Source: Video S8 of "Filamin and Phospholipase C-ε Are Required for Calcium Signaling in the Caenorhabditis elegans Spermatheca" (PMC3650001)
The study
The spermatheca is a contractile myoepithelial tube that stores sperm; oocytes enter it, are fertilised and leave through the spermatheca-uterine (sp-ut) valve into the uterus. The authors film calcium in living, anaesthetised worms and test what filamin (FLN-1, an actin-binding scaffold) and IP3 signalling do there.

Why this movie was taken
It shows a double mutant, fln-1(tm545); lfe-2(sy326). The first allele is a strong or complete loss of filamin; the second is a loss of function in LFE-2, a kinase that removes IP3. The calcium sensor GCaMP3 is expressed from the fln-1 promoter (brighter when calcium rises). One wide-field epifluorescence view, first ovulation. Colours are a lookup table for intensity, cool colours low. The distal (ovary) side is right, the sp-ut valve side left. Field 100 × 50 µm (4 pixels per µm). Clock in minutes:seconds, starting 30 s before oocyte entry from the right; acquired at 1 frame per second, played 20 times faster than real time.

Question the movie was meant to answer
In this double mutant, when and where does the calcium signal change, and what happens to the shape of the spermatheca and the position of the oocyte?

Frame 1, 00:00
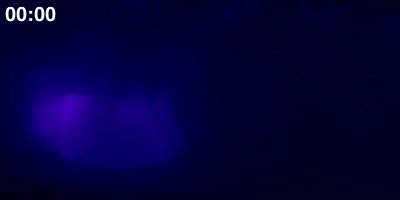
The spermatheca is at rest, 30 s before the oocyte enters. Its wall is a single layer of myoepithelial cells carrying contractile actomyosin bundles, with a neck facing the ovary and the sp-ut valve facing the uterus. From other work, the incoming oocyte stretches this wall, and phospholipase C (PLC-1) makes IP3, which opens the IP3 receptor ITR-1 and releases calcium from the ER. Calcium, together with Rho signalling, drives myosin to squeeze the embryo out through the valve.

The double mutant pulls on this pathway from two sides. Without filamin, the cells lose an actin crosslinker that may help turn stretch into signal and force. Without LFE-2, IP3 should persist once made. The test is whether extra IP3 restores calcium release when filamin is missing, and whether that calcium can still move the embryo.

For now GCaMP3 is dim throughout the tissue, so calcium is probably near baseline. The spermatheca is compact, about 38 µm long, as expected of an unfilled one. The valve-side end is modestly brighter, which could be higher resting calcium, but thicker folded tissue or more sensor would look the same. The oocyte carries no visible sensor and presumably waits in the dark ovary side.

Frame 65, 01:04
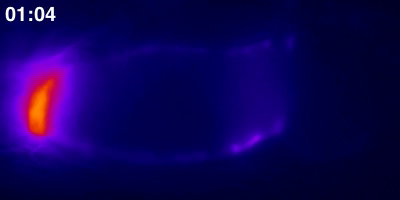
The oocyte enters and the sp-ut valve answers first, before the wall is visibly filled. At 00:32 GCaMP3 rises at the valve while the bag keeps its resting shape; the signal partly falls by 00:44, then climbs far higher by 01:04. This is a real calcium rise: thickening of compressed valve tissue might add some brightness, but not a rise, fall and larger rise.

Meanwhile the oocyte, a dark body, pushes in through the neck and stretches the spermatheca to about 65 µm long. The middle wall thins to a faint outline, so its dimness partly reflects spread-out sensor and cannot prove low calcium. The neck-side cells, the last to be stretched, are now brightening, most on one flank.

Stretch probably activates PLC-1, so IP3-driven release can evidently start without filamin. The large second valve rise needs no slow IP3 removal to explain it, because animals with normal LFE-2, wild type and fln-1 alone, also pulse at the valve on entry. The small early rise is absent from those two recordings, so extra IP3 may contribute there, on one animal each. The bag is not yet squeezing, and the oocyte remains behind the valve.

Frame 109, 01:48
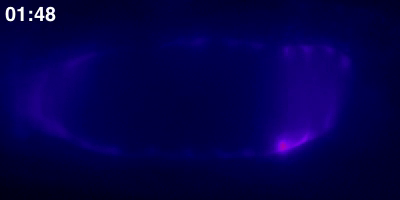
The oocyte finishes loading while the sp-ut valve's calcium pulse ends. GCaMP3 at the valve declines gently until 01:20, drops sharply by 01:28 and is near its resting level by 01:40. Thinning valve tissue may contribute, but so large and quick a fall is mostly falling calcium. Release has probably stopped and ER pumps are refilling the store, so losing LFE-2 does not hold this signal up.

The spermatheca lengthens from about 65 to 80 µm, mostly by 01:28, then holds steady, so the oocyte is probably fully inside. Its leading end rounds out the valve-side wall without passing through. Whether the valve is tightly shut cannot be read here: in other work the fln-1 mutant valve does not contract but stays loose (PMC6473838).

The neck-side cells brighten unevenly, ending with a hot spot on one flank. Calcium release is probably beginning there after filling. In wild type, waves later sweep toward the valve; here the signal stays local, and no squeezing follows yet.

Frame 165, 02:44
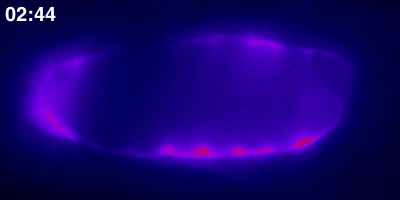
The wall of the spermatheca now starts repeated calcium release, so mechanically filled tissue without filamin can still signal. After a quiet start, GCaMP3 spreads by 02:08 from the neck-side hot spot along that flank and reaches the mid-wall by 02:16. It fades at 02:24, then surges along both flanks at 02:44. The outline barely changes, so these swings report calcium rather than wall thickness. The bright beads are probably thicker cell bodies seen edge-on.

The valve-side end climbs steadily from 02:08, even while the mid-wall fades, so the regions are not yet in step. IP3 and calcium may pass between cells through gap junctions, with slow IP3 removal favouring repeats, but no single mutant is shown here.

The signal no longer stays local, as I said at 01:48. Force output remains small: the hot spot drifts about 5 µm toward the neck, perhaps as neck cells tighten, but the bag stays near 80 µm long and the oocyte has not left.

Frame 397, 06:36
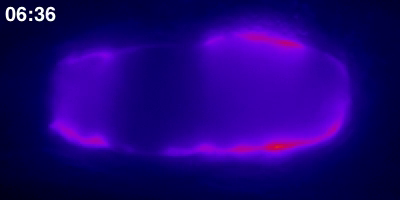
The wall of the spermatheca now pulses calcium every 25–45 s, and it tightens a little without expelling the oocyte. The mid-wall and neck-side flanks peak together at 02:44, 03:24 and 03:56, falling back almost to baseline between; later pulses ride on a raised background. The valve-side cells peak about 8–12 s after each of these early pulses, and the delay shrinks to about 4–8 s afterwards. Release therefore runs roughly toward the valve, the wild-type direction, although neck and mid-wall fire almost as one and the valve-side answer is weak. Filamin is not needed for that order.

The bag shortens from about 80 to 74 µm. The flank hot spots creep toward the nearly stationary neck, so neck-side cells are probably contracting and drawing the more passive middle wall over the oocyte. The valve-side end face dims and flattens, leaving two brighter flanks, much as the wild-type end does when its valve dilates; it may be starting to open.

Calcium therefore engages some contraction. Without filamin, force is probably transmitted poorly: in other work fln-1 mutants fail to maintain aligned actin bundles once stretched, and their valve stays loose (PMC6473838), so a tightly closed valve is a less likely obstacle.

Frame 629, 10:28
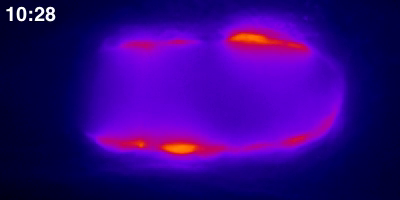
The spermatheca now raises calcium along most of its wall and contracts steadily, through a run of small pulses on a rising background. The wall fires about every 15–20 s by the middle of the interval, faster than before, and the level between pulses keeps climbing in valve-side cells and in patches on both flanks. The regions are nearly in step, with the valve side at most a few seconds behind. By 10:28 GCaMP3 is the strongest since filling, and it bridges the formerly dark middle wall. Bunched-up cells concentrate sensor, but a shortening of about 14% is too small to explain most of this rise. Persistent IP3 could favour the faster pulsing and the rising floor.

The bag shortens from about 74 to 64 µm, steadily after 07:16, because the valve-side end draws about 9 µm toward the neck. This revises my picture of mainly neck-side contraction: valve-side and middle cells probably pull too. Width hardly changes, so contents are probably leaving between the open-looking valve-side flanks as the wall retracts over them. An unlabelled embryo would be invisible outside; deepening of the bag is an alternative, so exit remains unproven.

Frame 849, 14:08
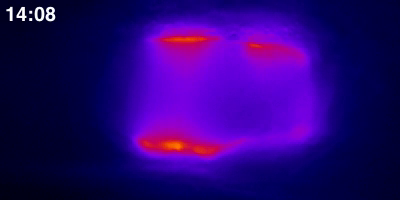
The spermatheca now contracts strongly from both ends while its valve-side cells fire their largest calcium pulses. From 10:48 both valve-side flanks and the wall between them flash about every 11–16 s; one flank reaches a sustained high level between pulses around 12:00. From 13:00 the pulses separate into slow, large ones at 13:00, 13:24 and 14:00, with deep troughs between, while the neck-side cells fade from their earlier peak. The 13:32 low is only a trough. At the last pulse the neck side rises about 8 s before the valve side; the two before it rise almost together.

The bag shortens from about 64 to 44 µm by 13:32, then holds, although another full pulse follows at 14:00. Shortening has therefore stalled while calcium still cycles. The valve-side wall draws inward about 12 µm, while the rounded neck-side end flattens and moves in about 8 µm. Myosin is probably engaged throughout, so filamin is not indispensable for substantial force.

The valve-side opening keeps its width while the neck-side half narrows by about 3–4 µm. Losing nearly a third in length as well makes at least partial expulsion likely, through the widely parted valve-side flanks. The unlabelled embryo is not seen outside, so how much has left is unproven.

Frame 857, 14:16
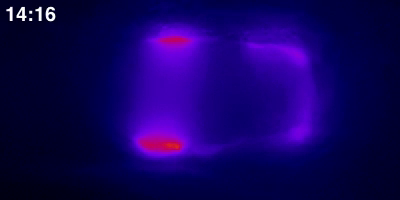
The spermatheca quickly clears calcium from its middle and neck-side wall, while its valve-side cells hold on to more. By 14:12 GCaMP3 has collapsed across the mid-wall and in the inner bead of one valve-side flank; the neck-side flank fades mostly over the next 4 s. The outline barely changes, so this is falling calcium rather than thinning tissue. ITR-1 release has probably stopped and ER pumps are refilling the store. Losing LFE-2 therefore does not lock release on; IP3 phosphatase activity or calcium feedback on the channel could end it.

On that flank, the signal now ends abruptly where the inner bead went dark, probably at a cell border. Neighbouring cells can thus stop separately, so any gap-junction coupling does not keep them in step.

The bag stays near 45 µm long. Contraction may outlast calcium through Rho-sustained myosin activity, though 8 s may be too short to see relaxation. No embryo exit is visible.

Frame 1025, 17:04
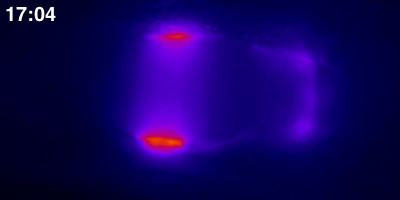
The spermatheca fires one slow calcium pulse that starts at the neck and reaches the valve side later, but it does not shorten the bag. GCaMP3 in the neck-side wall rises by 14:48 and peaks at 15:00. The valve-side flanks follow, rising by 15:04 and peaking around 15:12–15:20, with signal spreading back into the inner cells that had gone dark; by 15:40 it has retreated to nearly the same edge, supporting a cell border there. Those inner cells had switched off reversibly, probably refilling their ER stores within a minute. The order is toward the valve, with a delay of about 15 s, while the middle wall stays comparatively dim.

Both ends then hold a steady raised level to 17:04, the neck-side end face as well as the outer valve-side cells. Slow IP3 removal could favour such plateaus, but bunched tissue concentrating sensor may contribute.

The bag stays about 45 µm long with its width little changed, so almost three minutes after mid-wall calcium fell it has not relaxed. Residual neck calcium and Rho-driven myosin could both hold it; in other work Rho kinase is enriched in the distal neck and the valve (PMC6473838). Most of the embryo is still not directly visible.

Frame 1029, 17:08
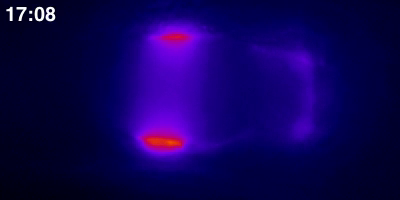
The neck-side cells of the spermatheca begin to switch off: after holding a steady plateau for more than a minute, they lose a clear part of their GCaMP3 signal within these 4 s. The neck-side wall dims at both corners and along its end face without changing shape, so this is falling calcium rather than thinning tissue. It is the start of a new drop, not the continuation of a slow decline. The valve-side cells dim only slightly and stay well above the neck. ER pumps are probably outpacing release at the neck side, while some release may persist near the valve, so the two ends are again independent.

The bag stays about 45 µm long and no narrower, so the drop has not yet brought relaxation. An emptied spermatheca normally collapses, as the wild-type one does; this sustained width, with the valve-side flanks held far apart, suggests that part of the embryo is still inside. Partial exit fits best with the earlier shortening, because the embryo carries no visible label and cannot be placed directly.

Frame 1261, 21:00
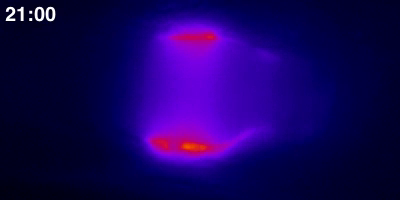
The spermatheca first relaxes at the neck, then restarts as a pacemaker, firing waves that run from the valve side to the neck. GCaMP3 at the neck is nearly gone by 17:28, and its flat end face has rounded out about 4 µm toward the ovary by then, so the neck was being held in by tension and something inside pushes back.

After a minute of quiet the valve-side cells flare at 18:36, and signal crosses the middle wall to the neck within about 6 s. Large pulses follow at 19:12, 19:32, 20:04 and 20:28, and another starts on the valve side at 21:00. Most begin valve-side and reach the neck 4–6 s later; the 19:32 pulse is nearly simultaneous. This reverses the earlier, wild-type order, but it shows that the two ends can be coupled across the middle. The valve-side plateau collapses between pulses, so it was mostly real calcium.

At 19:40 the neck face is still drawn in and flat although calcium has fallen, so contraction outlasts it by seconds; by 21:00 the face bulges again. The valve-side wall shifts inward only 2–3 µm. Persistent IP3 may favour the repeats. Tension starting at the valve side probably presses the retained part of the embryo back toward the neck rather than outward.

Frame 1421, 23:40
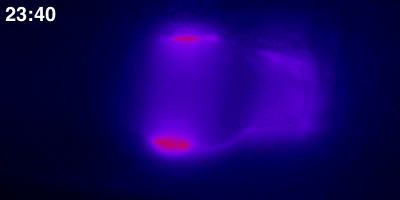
The spermatheca fires two more whole-bag calcium waves from the valve side, then loses them, and the last pulse belongs to the neck alone. The wave begun at 21:00 crosses the middle wall, peaks everywhere by 21:08–21:12 and is gone by 21:24. A second, just as large, starts valve-side about 21:56, reaches the neck a few seconds later, peaks at 22:08 and ends by 22:20. Neither visibly shortens the valve-side end. The ends are coupled in these waves, again in the order opposite to wild type, so partly refilled stores need not be invoked.

At 23:08 GCaMP3 rises near one corner of the neck's end face, fills the neck-side wall to a peak at 23:24 and is already fading by 23:40, while that face flattens and moves in about 3 µm. Bunching alone would not light the whole region, so calcium probably drives this contraction. This time the signal largely stops at the dim mid-wall, with only a slight rise valve-side.

A faint outline also brightens briefly on the uterine side, beyond the bag, at 22:24 and 23:20. It is probably uterine wall, because fln-1 reporters are expressed in the uterus (PMC3143143). The neck's repeated rebound fits a partly retained embryo.

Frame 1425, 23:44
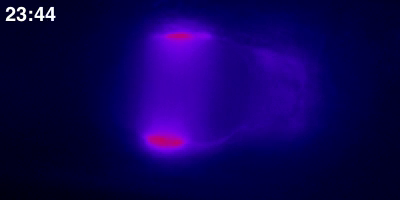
The neck-side cells of the spermatheca finish their calcium pulse, while the valve-side cells keep their signal. GCaMP3 falls by about a third across the neck-side flanks and end face within these 4 s, the steepest step of a decline that began after 23:24. The valve-side flanks stay about as bright, so a general loss of focus is unlikely, and the wall has not visibly thinned. Falling calcium is the best reading: ITR-1 release has probably stopped and ER pumps are clearing the cytosol. Losing LFE-2 does not prevent shut-off, though here it took about 20 s rather than the few seconds seen at 14:12. For this pulse the ends switch independently across the dim mid-wall, unlike the shared waves of the previous minutes.

The end face remains flat and drawn in although its calcium has dropped, so contraction again outlasts the signal, probably through myosin that stays active for longer.

The whole spermatheca shifts about 2 µm toward the uterus, both ends together, with length and width nearly unchanged. That is probably movement of the worm or surrounding tissue rather than squeezing, and it is no evidence of embryo exit.

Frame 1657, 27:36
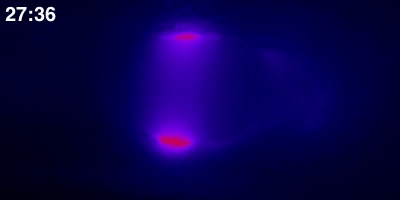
The spermatheca's two ends settle into different states: the neck side stays quiet and relaxed, while the valve-side cells hold a slowly strengthening signal without further squeezing. GCaMP3 at the neck drops close to background by 24:00 and shows only one very small rise, at 25:16. Bleaching is unlikely because the valve-side flanks brighten slightly. Neck-side IP3 production or release has probably waned despite the loss of LFE-2.

By 24:24 both ends have moved back toward the ovary by about 2 µm, reversing the shift at 23:44 and supporting tissue movement as its cause. The neck-side face rounds out another 2 µm, then roughly holds, so the contraction that outlasted its calcium pulse has ended, with retained contents probably pushing the wall out.

On the uterine side a faint outline lights for 10–20 s at 24:04, 25:08, 26:00 and 27:16, about once a minute. It is probably uterine wall with its own calcium pulses, since fln-1 reporters are expressed in the uterus (PMC3143143). At 27:16 it shows a blunt cap and one side running back to the bag's open end, as if around a body about 25 µm long. That fits part of the embryo lying in the uterus, though the embryo itself is unlabelled.

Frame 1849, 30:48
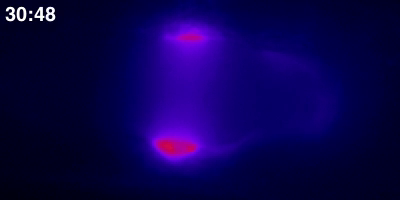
The spermatheca stays stalled, with its valve-side cells raised and its neck quiet and relaxed, while the uterine side reveals more of what lies beyond it. From 28:16 to 29:40 the faint uterine-side outline stays lit for almost a minute and a half, longer than its earlier flashes. Its long edge runs from the bag's open end to a blunt tip, with a fainter trace opposite. Tip and neck face lie about 75–80 µm apart, close to the length of the bag when filled. The simplest reading is an embryo straddling the valve, with perhaps a third outside and the wall drawn back over the rest. This is an inference from surrounding, probably uterine, tissue, since the embryo carries no label.

The spermatheca drifts about 2 µm toward the uterus around 27:50 and returns. At 28:48 its whole outline shifts and sharpens at once, so movement or refocus explains the clearer neck rim and the split of one valve-side flank into two peaks. That flank had already been rising gradually before the jump, and it falls by about a tenth, mostly between 29:36 and 30:00. A lingering release with slow IP3 removal is possible. The valve-side cells do not advance, so this tonic calcium produces no visible squeezing, and exit is not completed.

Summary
The spermatheca is a myoepithelial bag that should answer oocyte entry with IP3-driven calcium release, then squeeze the embryo into the uterus. In this double mutant, the sp-ut valve fires during entry (00:32–01:04) and quiets by 01:28–01:40, while the bag stretches from about 38 to 80 µm. From 02:08 the wall fires repeated pulses, at first every 25–45 s with the valve side about 10 s behind the middle, then faster on a rising background. Contraction is slow until this becomes widespread; the largest pulses come at the valve side between 10:48 and 14:00. The bag shortens to 74 µm at 06:36, 64 at 10:28 and 44 at 13:32, then stalls. Calcium collapses at 14:12, a single neck-to-valve pulse follows at 15:00, and the neck relaxes after 17:08. From 18:36 to 22:08 whole-bag waves return, mostly from the valve side to the neck. A neck-only pulse follows (23:24), then a tonic valve-side signal to the end.

The neck-side half also narrows, to about 20 µm by 23:40. With the shortening, this favours substantial loss of contents.

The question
The movie answers the calcium and shape parts clearly, and oocyte position indirectly. The oocyte enters visibly. Afterwards the valve end opens into two flanks still 27 µm apart (14:16, 30:48), as in wild type during exit, but the bag never collapses. At 27:16 and 28:16–29:40 a faint outline, probably uterine wall, extends about 25 µm beyond the open end; its tip lies 75–80 µm from the neck, close to the filled length. My best reading is an embryo stuck partly out. A fln-1 single mutant from the same study is still about 67 µm long at 14:08, against about 50 here by the same measure, so loss of LFE-2 probably strengthens contraction without completing exit. That compares one animal of each.

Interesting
1. Wave direction reverses. Early pulses reach the valve side last (02:44–04:00), as in wild type, but most pulses from 18:36 to 22:08 start there and reach the neck 4–8 s later. Later the neck fires nearly alone (23:24), so coupling between the ends is variable. I am confident of the order, unsure of the cause. Valve-side cells gripping the embryo may be the most stretched. Test: photo-release IP3 at one end, with and without gap-junction subunits.

2. Calcium release still ends without LFE-2, within seconds at 14:12–14:16 and over about 20 s at 17:08 and 23:24–23:44. IP3 phosphatase IPP-5 or calcium inhibition of ITR-1 may terminate it. I am confident of the falls, not of the mechanism. Test: remove ipp-5 in this background and image an IP3 sensor with GCaMP.

3. Neck-side contraction outlasts its calcium, then reverses (19:40, 23:44 to 24:24). Rho kinase, enriched in the distal neck and valve (PMC6473838), may keep myosin active, while remaining contents push back. Confidence is moderate, because tissue drift affects small displacements. Test: film a myosin reporter and a labelled embryo membrane while reducing LET-502.

